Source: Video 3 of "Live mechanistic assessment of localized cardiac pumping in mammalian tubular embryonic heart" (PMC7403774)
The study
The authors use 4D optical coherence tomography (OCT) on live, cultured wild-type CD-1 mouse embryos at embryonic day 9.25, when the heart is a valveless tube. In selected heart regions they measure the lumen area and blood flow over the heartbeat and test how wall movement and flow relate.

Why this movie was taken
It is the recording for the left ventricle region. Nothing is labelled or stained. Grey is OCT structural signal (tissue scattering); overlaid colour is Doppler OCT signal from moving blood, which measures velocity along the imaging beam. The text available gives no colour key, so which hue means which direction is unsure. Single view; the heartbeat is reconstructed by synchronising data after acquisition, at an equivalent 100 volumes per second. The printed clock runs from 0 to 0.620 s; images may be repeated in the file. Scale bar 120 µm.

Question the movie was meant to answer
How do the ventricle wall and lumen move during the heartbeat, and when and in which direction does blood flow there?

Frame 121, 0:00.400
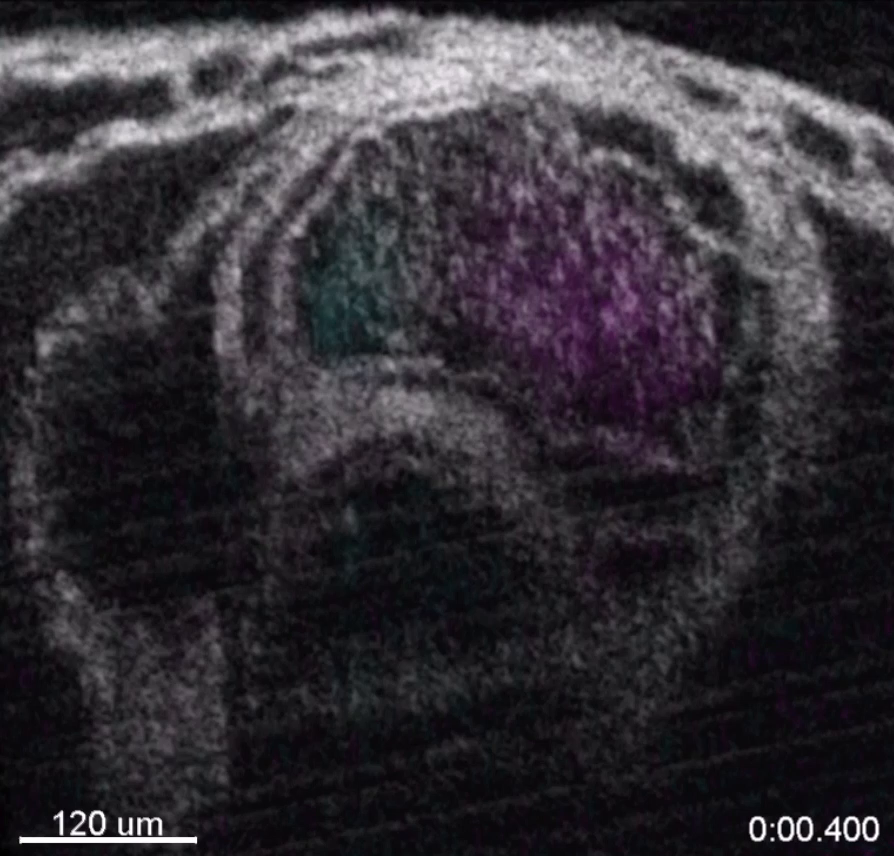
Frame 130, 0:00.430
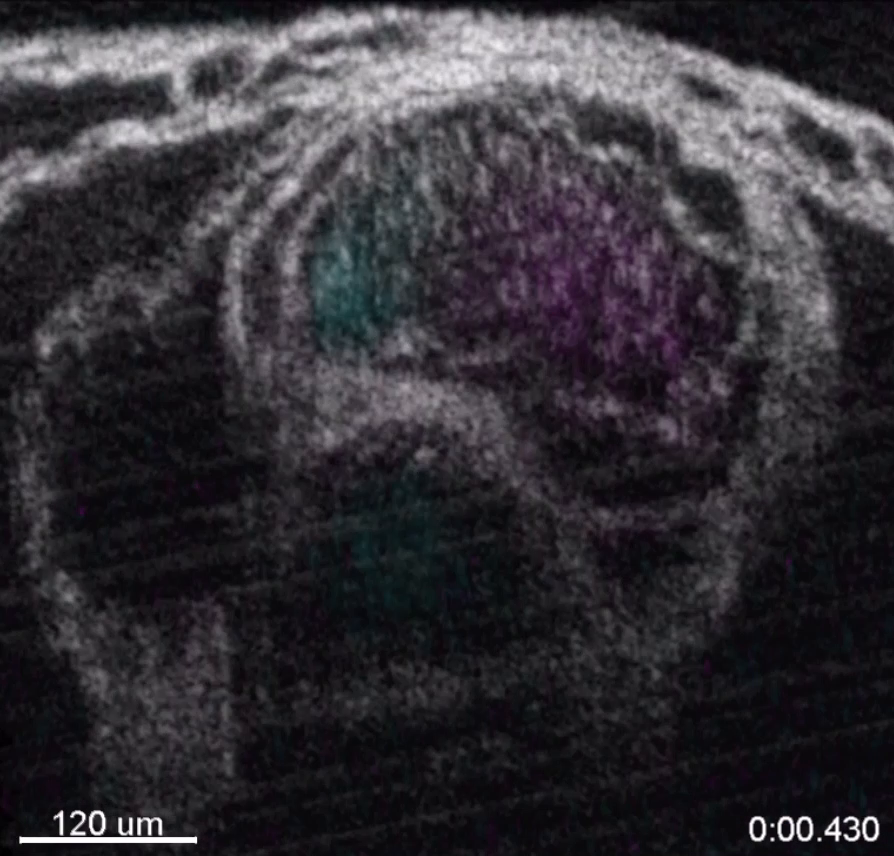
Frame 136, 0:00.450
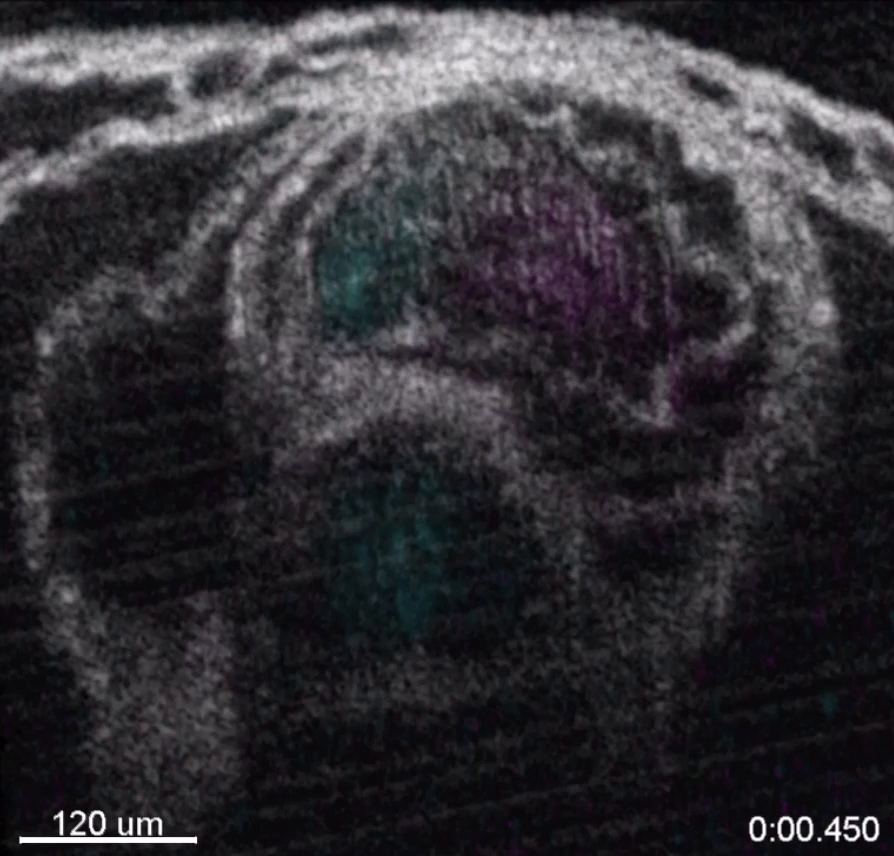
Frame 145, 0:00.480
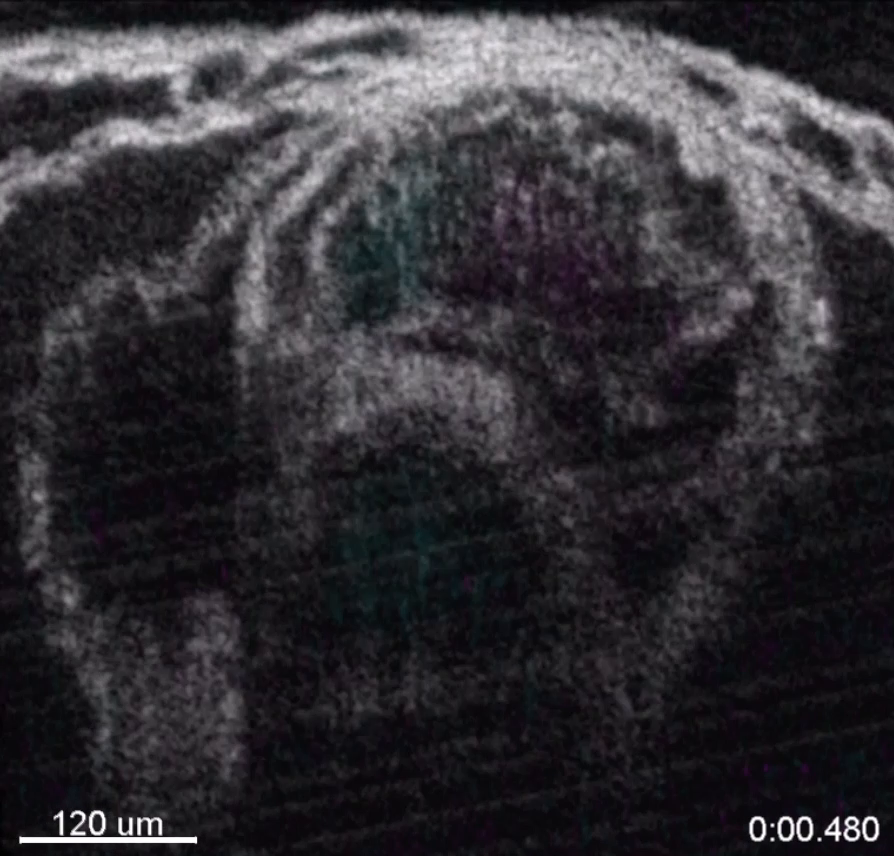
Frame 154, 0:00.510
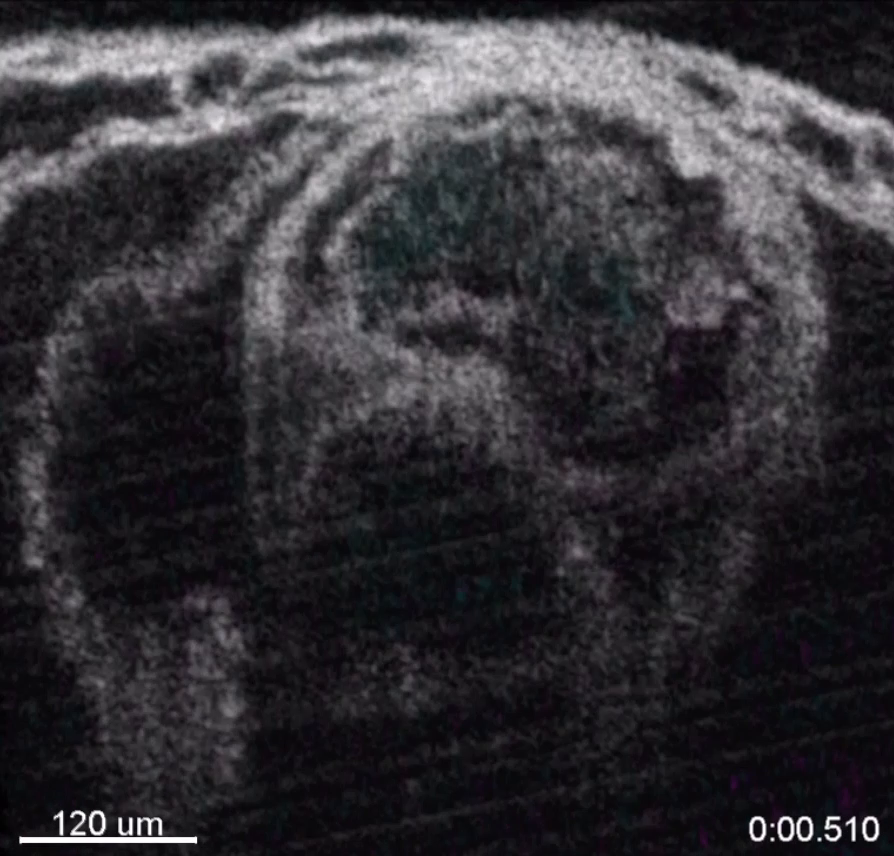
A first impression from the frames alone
The moving ventricular floor may calibrate the unknown Doppler sign: inflow sign probably means motion toward the body wall. The background gives no Doppler key, but the tissue may supply one. Seen: while the floor rises toward the body wall (about 0.38-0.45 s), its ridge, jelly pocket and outer layer carry the inflow sign. At 0.44-0.45 s this tint lies beyond the lateral edge of the shrinking blood signal, so carry-over from blood directly above is a poor explanation. At about 0.60 s, as the floor retreats, a faint opposite-sign tint appears in the deep layers. Inference: inflow sign is motion toward the body wall and the other sign is motion away from it. Blood would then rise from the deep inlet, cross beneath the body wall and descend along the free wall. The notes' estimate of roughly 15-25 µm in 20-30 ms gives a tissue speed near 1 mm/s, a rough internal velocity scale. Earlier notes treated this tint only as a nuisance.

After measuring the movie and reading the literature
Heart wall colour confirms printed flow-direction key
In this mouse embryo heart movie, the rising heart wall takes on the Doppler colour expected from its own motion, which agrees with the direction key already printed in the paper's figures: magenta means up, toward the body wall.

The first reader asked whether the ventricle's moving floor could reveal what the Doppler colours mean, believing no key existed. The observation is real and the inferred sign is right, but the premise is wrong: Fig. 6, the figure of this movie, prints cyan = Down and magenta = Up. Raw phase and a moved phantom, the decisive tests, could not be run.

When the left ventricle contracts, from about 0.40 s, the endocardial floor snaps toward the body wall at up to 0.9-1.4 mm/s, and the outer layer at 0.36-0.48 mm/s. The reader's 'near 1 mm/s' was fair. After removing a constant magenta offset of grey tissue, tint follows speed in four of four floor layers (r 0.85-0.96) and more loosely in the inner-curve wall (0.69). Three layers in the right-ventricle movie and two in the outflow movie agree (0.44-0.88). In all 10 layers from 3 embryos, no time shift of 60 ms or more does as well.

Carry-over from blood above does not explain the left-ventricle floor: the relation survives removal of the tint just above (partial r 0.71-0.97 in five layers), and the floor is neutral under strongly magenta blood early in filling. One right-ventricle layer is less clean (partial r 0.36). The jelly pocket's tint is cleanly separate from the lumen only at 0.44-0.45 s, and may be wall signal spread by averaging (inference).

The opposite half is weaker. Descending wall is clearly cyan only in the right-ventricle movie (two of three layers). In the left ventricle the shift at about 0.60 s is near noise, since a deeper control drifts as much the other way, and the descending inner wall and outflow wall show none. Two blind trackers gave weak overall correlations and some wrong-way bins.

The proposed blood path, up from the inlet and down along the far side, is already labelled in Fig. 6 as flow into and out of the ventricle. The text, read in full, does not mention wall colour, but Eq. 1 gives axial velocity to every pixel, and measuring wall velocity by OCT is cited as earlier work.

The colour scale implied by the wall puts blood at 0.40 s near 2-4 mm/s, compatible with the published 3.2 mm/s, but blood at 0 s would come out higher. It is a consistency check, not a calibration.

Verdict: sound observation, correct sign, already printed, no new biology. The practical lesson, for this movie, is that magenta at the lumen's lower edge during contraction can be wall rather than blood.

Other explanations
1. Carry-over or shadow from blood above: against it, partial r 0.71-0.97 in the 5 LV layers, neutral floor under magenta blood at 0-0.10 s, magenta inner wall under cyan blood. For it, right-ventricle layer x650 falls to partial r 0.36. About 5% as main cause of the LV floor tint.
2. Constant magenta bias of grey tissue: real, about -3 units, subtracted. About 1%.
3. Whole-sample motion or phase drift: same-depth control left of the heart stays within 2.4 SD and the deeper band within about 2 SD during the rise, while the floor band moves up to 17.9 SD. About 2%.
4. In the dark jelly pocket, fluid motion or spread from the averaging window rather than jelly itself: not separable here (grey 18-27 at 0.44-0.45 s). About 50% for the pocket alone.
5. Opposite colour convention: excluded by the printed key. <1%.

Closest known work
Nearest opened: PMC7403774 itself, which prints the sign key and measures blood only; what is left is that wall tint agrees with the key.
PMC10490597 (opened, passages): its introduction says earlier work measured myocardial wall velocity to extract radial strain and strain rate; so wall velocity by OCT is known. Not used there to check a colour key.
PMC5920204 (opened, passages): embryonic heart Doppler OCT; its references list heart wall velocimetry by Doppler OCT in Drosophila (Choma 2010) and wall strain rate in chick outflow tract (Li). Known to me here by title only; Choma (PMC2994925) could not be opened.
PMC7712379 (opened, passages): review; Doppler OCT analyses movements, mainly used for blood.
PMC9409458 (opened, passages): review by the same group; wall from structure, blood from Doppler.
Left as new: nothing biological; only the self-consistency check.

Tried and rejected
2D patch matching: fast motion exceeded its search limit and blood entered the patches; its results partly contradict the claim and are reported. Blind strip tracking: right trend, but failures in fast bins; replaced by layer-by-layer tracking with a time-shift null. Raw tint as signal: rejected, constant magenta offset. Pocket tint at 0.41-0.43 s as proof against carry-over: rejected. Cyan at 0.60 s in the left ventricle as firm evidence: rejected, control drifts too. Earlier statement that the outflow movie barely shows the effect: revised, 2 of 2 layers do on the upstroke. Velocity scale as calibration: rejected, blood at 0 s would exceed the published speed.

